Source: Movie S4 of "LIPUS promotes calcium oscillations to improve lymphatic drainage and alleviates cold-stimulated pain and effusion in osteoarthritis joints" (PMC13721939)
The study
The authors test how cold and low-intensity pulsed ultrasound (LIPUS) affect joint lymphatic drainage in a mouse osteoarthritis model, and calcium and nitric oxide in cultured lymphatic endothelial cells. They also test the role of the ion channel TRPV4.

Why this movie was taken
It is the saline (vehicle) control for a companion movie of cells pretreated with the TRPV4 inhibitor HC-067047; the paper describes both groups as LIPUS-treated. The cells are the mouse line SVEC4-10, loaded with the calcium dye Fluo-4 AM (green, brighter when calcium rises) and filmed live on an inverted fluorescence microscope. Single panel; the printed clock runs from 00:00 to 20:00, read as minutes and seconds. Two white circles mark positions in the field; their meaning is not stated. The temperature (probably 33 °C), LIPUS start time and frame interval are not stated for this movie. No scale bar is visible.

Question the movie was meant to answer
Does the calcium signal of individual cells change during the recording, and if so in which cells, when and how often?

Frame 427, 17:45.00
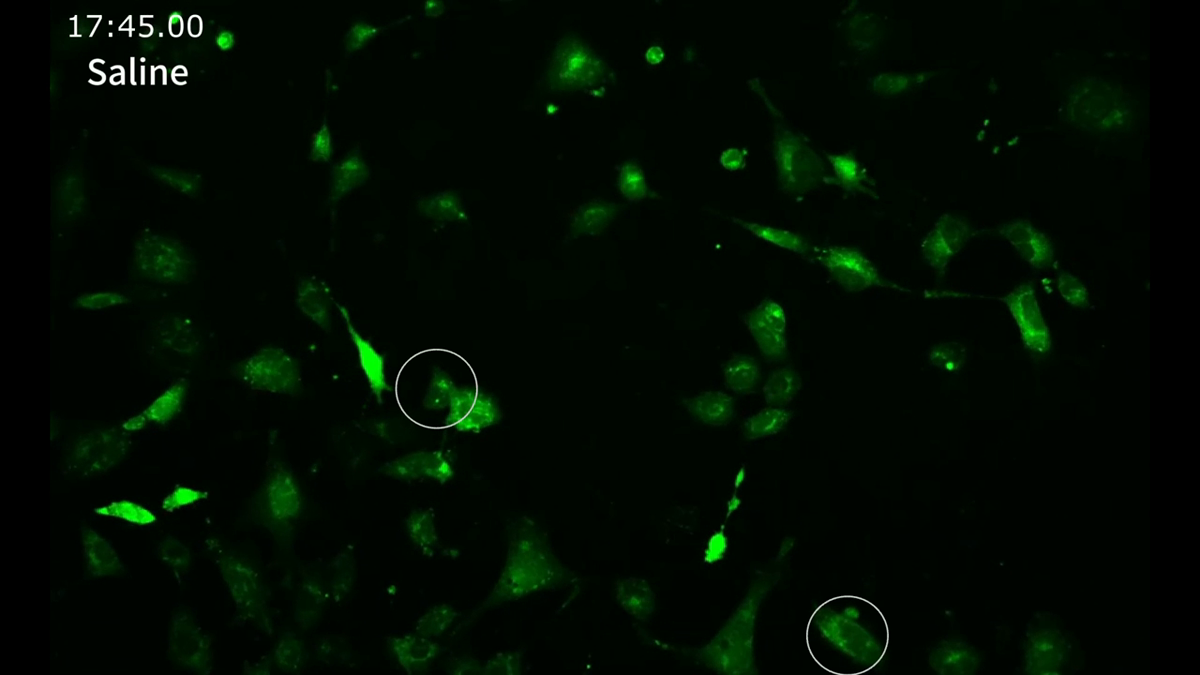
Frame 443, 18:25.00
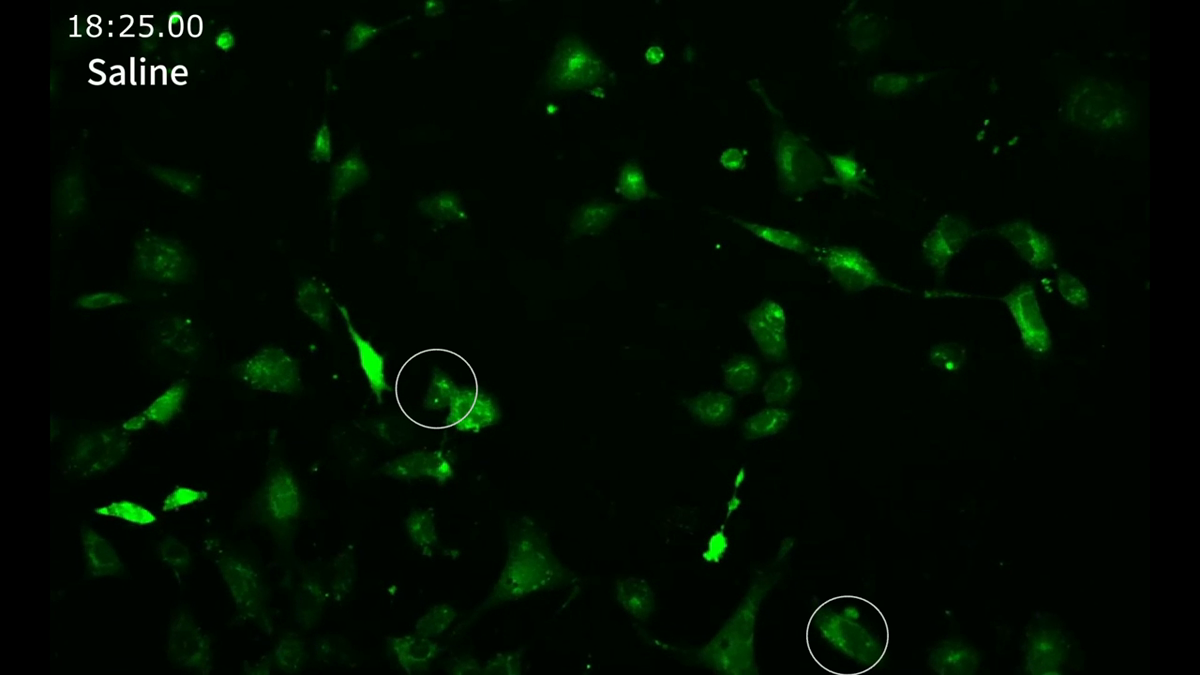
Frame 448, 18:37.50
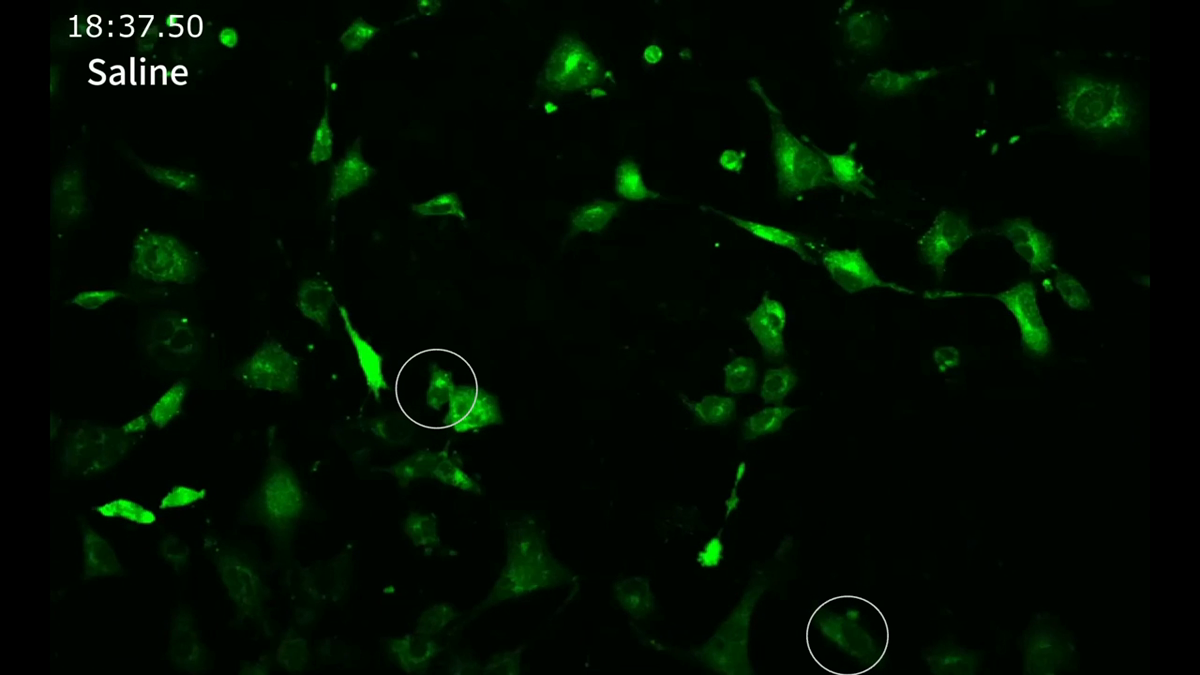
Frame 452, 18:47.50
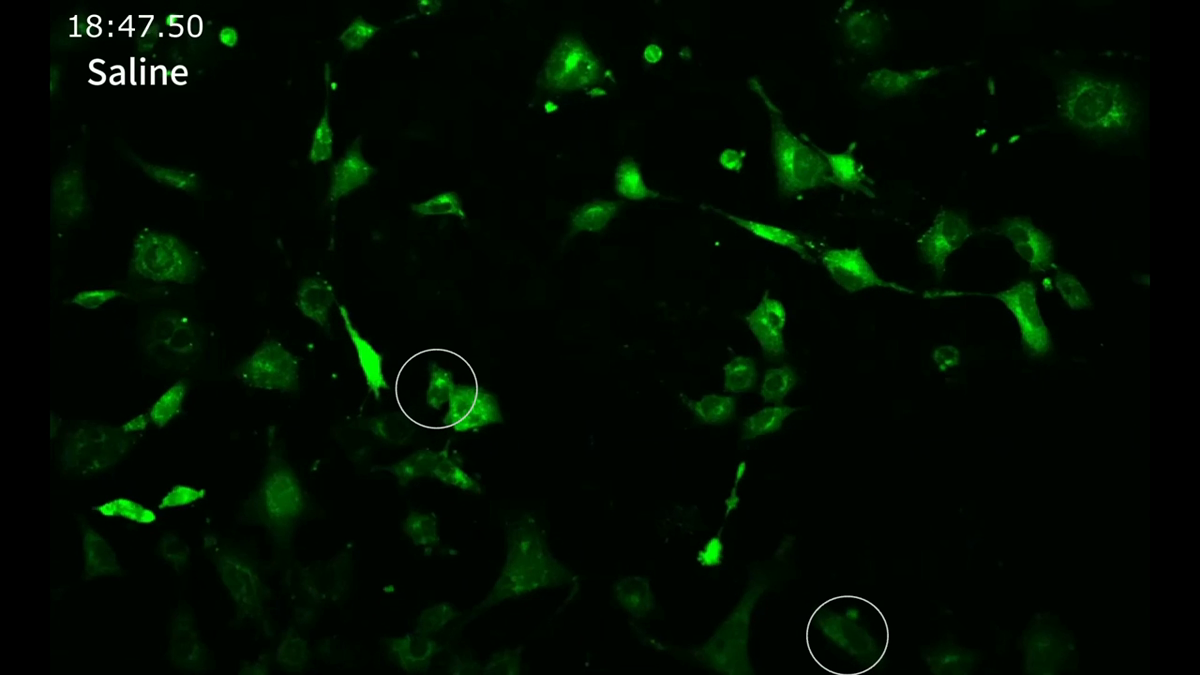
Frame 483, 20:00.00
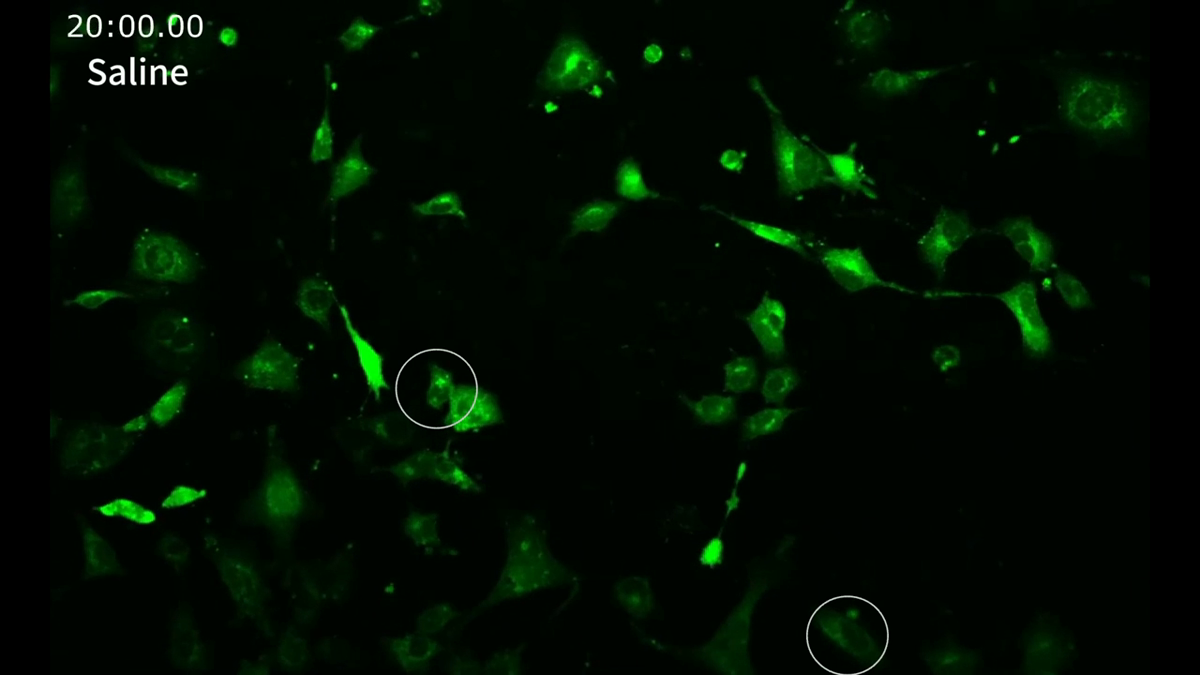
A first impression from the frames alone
The last 85 seconds probably belong before the first image. Frames: within one image interval near 18:35 to 18:37, unconnected cells regain opening-like shapes, brightness reverts in both directions, the round cell loses its compact bright spot, and loose fragments return to their opening arrangement. The segment then converges on the 00:00 image. Cells could not remodel together so fast, and refocusing cannot move fragments. Inference: the segment is a misplaced early baseline. Read at face value, it would look like recovery of the lower cell plus brightening elsewhere, and it would distort any trace or response count. If restored to the start, it lengthens the quiet period before the first clear transient to about eight and a half minutes.

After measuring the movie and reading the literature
Control movie's ending belongs before its beginning
The last minute and a half of this calcium movie does not continue the recording: the cells jump back to a state close to, but not copied from, the opening and then run up to it, so the ending is very probably a misplaced beginning.

What could not be tested comes first. There are no acquisition timestamps, and the paper's calcium trace (Fig 8B) could not be viewed. The order of the images is therefore inferred from the images themselves, and how the error arose is a guess.

The movie is meant to show calcium changes in saline-treated, LIPUS-exposed lymphatic endothelial cells over 20 minutes. Until 18:35 it is one slow recording: many cells dim, some retract, fragments shift, and a few cells flash, among them one near the upper circle around frame 250 and the lower circled cell from about frame 185. Similarity to the opening falls throughout.

At 18:37.5 the picture jumps. The step is 11.4 grey levels, against 1-1.7 for most new images. Of 115 bright spots, 37 rise by more than a quarter and 14 fall by more than a fifth; none does so at four comparison times. The new brightness pattern is that of the opening (r=0.993), and going from the last frame to the first changes no spot by more than 13%. Outlines and fragments regain opening-like forms without stage movement.

The nine images of the segment are not copies of any earlier image. Tried at every position, the segment fits best exactly before the opening in 102 of 110 local patches and in all eight whole-image settings. The same test sends the last nine images of three companion movies to their openings in 0 of 161, 2 of 98 and 0 of 141 patches. Running direction is less certain than position, though forward is cheaper in 105 of 110.

Some measurements do not help. An object-drift test failed its own controls. Similarity to the latest frames does not order the segment. Its mean brightness rises, whereas the later recording falls. The join to frame 1 is larger than one image step, so a few images may be missing.

One companion, mmc10, continues after its clock stops and replays copies of its own opening; mmc10 and mmc13 also hold their first image. Clocks in these files were thus laid over edited clips. A looped clip with a trimmed head would produce what is seen here, but that is inference.

The first reader was right about the segment; the 8.5-minute quiet period is not confirmed. Consequences for published counts are unknown: the cut makes 42 of 115 spots look responsive against their preceding frames, but adds only one against the opening baseline. The passages read mention no reordering; the two supplements viewed concern other data. This is an editing artefact in one file, not biology.

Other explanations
Real recovery or response at 18:37 (<1%): needs separate cells and loose fragments to return to opening states within one ~10 s image, in both brightness directions (51 of 115 spots).
Refocus or dish disturbance (about 2%): stage shift is at most 0.25 px; focus cannot restore fragment arrangement or give r=0.993 with the opening. It could explain the extra step at 451->452.
Block acquired before frame 1 but played backwards (about 2%): at the start, forward is cheaper in 105 of 110 patches. Direction is weaker evidence than position: the same forward test at the wrong end gives 64/161, 31/98 and 20/141.
Replay of opening frames, as in mmc10 (about 1%): best-match distances 2.7-4.5, no copies.
Compression artefact (<1%): the block has its own ~10 s updates, and re-encoding does not move objects.

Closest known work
PMC12021083 (opened): the nearest opened paper, an earlier LIPUS chondrocyte calcium study with the same microscope model, LIPUS settings and 1.25x peak rule. It differs in cell type and 0.5 s image interval, and marks LIPUS on/off on its traces; passages read report no misordered movie. What is left as new is only the editing fault in this file.
PMC13721939 (source, opened): does not mention the cut.
PMC12846185 (abstract only, not opened): frame-difference and similarity methods for tampering in dashcam video; similar idea, different field.

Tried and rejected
Backward-drift test on 82 objects: positive controls failed (r -0.34 to 0.19), so not used (first version crashed). Exact-copy search: negative here, positive for mmc10. Global stage shift: none. Using mmc10 as a control for direction: rejected, since forward and reversed placement are tied (3445.2 vs 3445.5). Viewing Fig 8: unavailable. Searches on the assay and on misordered movies found no report of this.

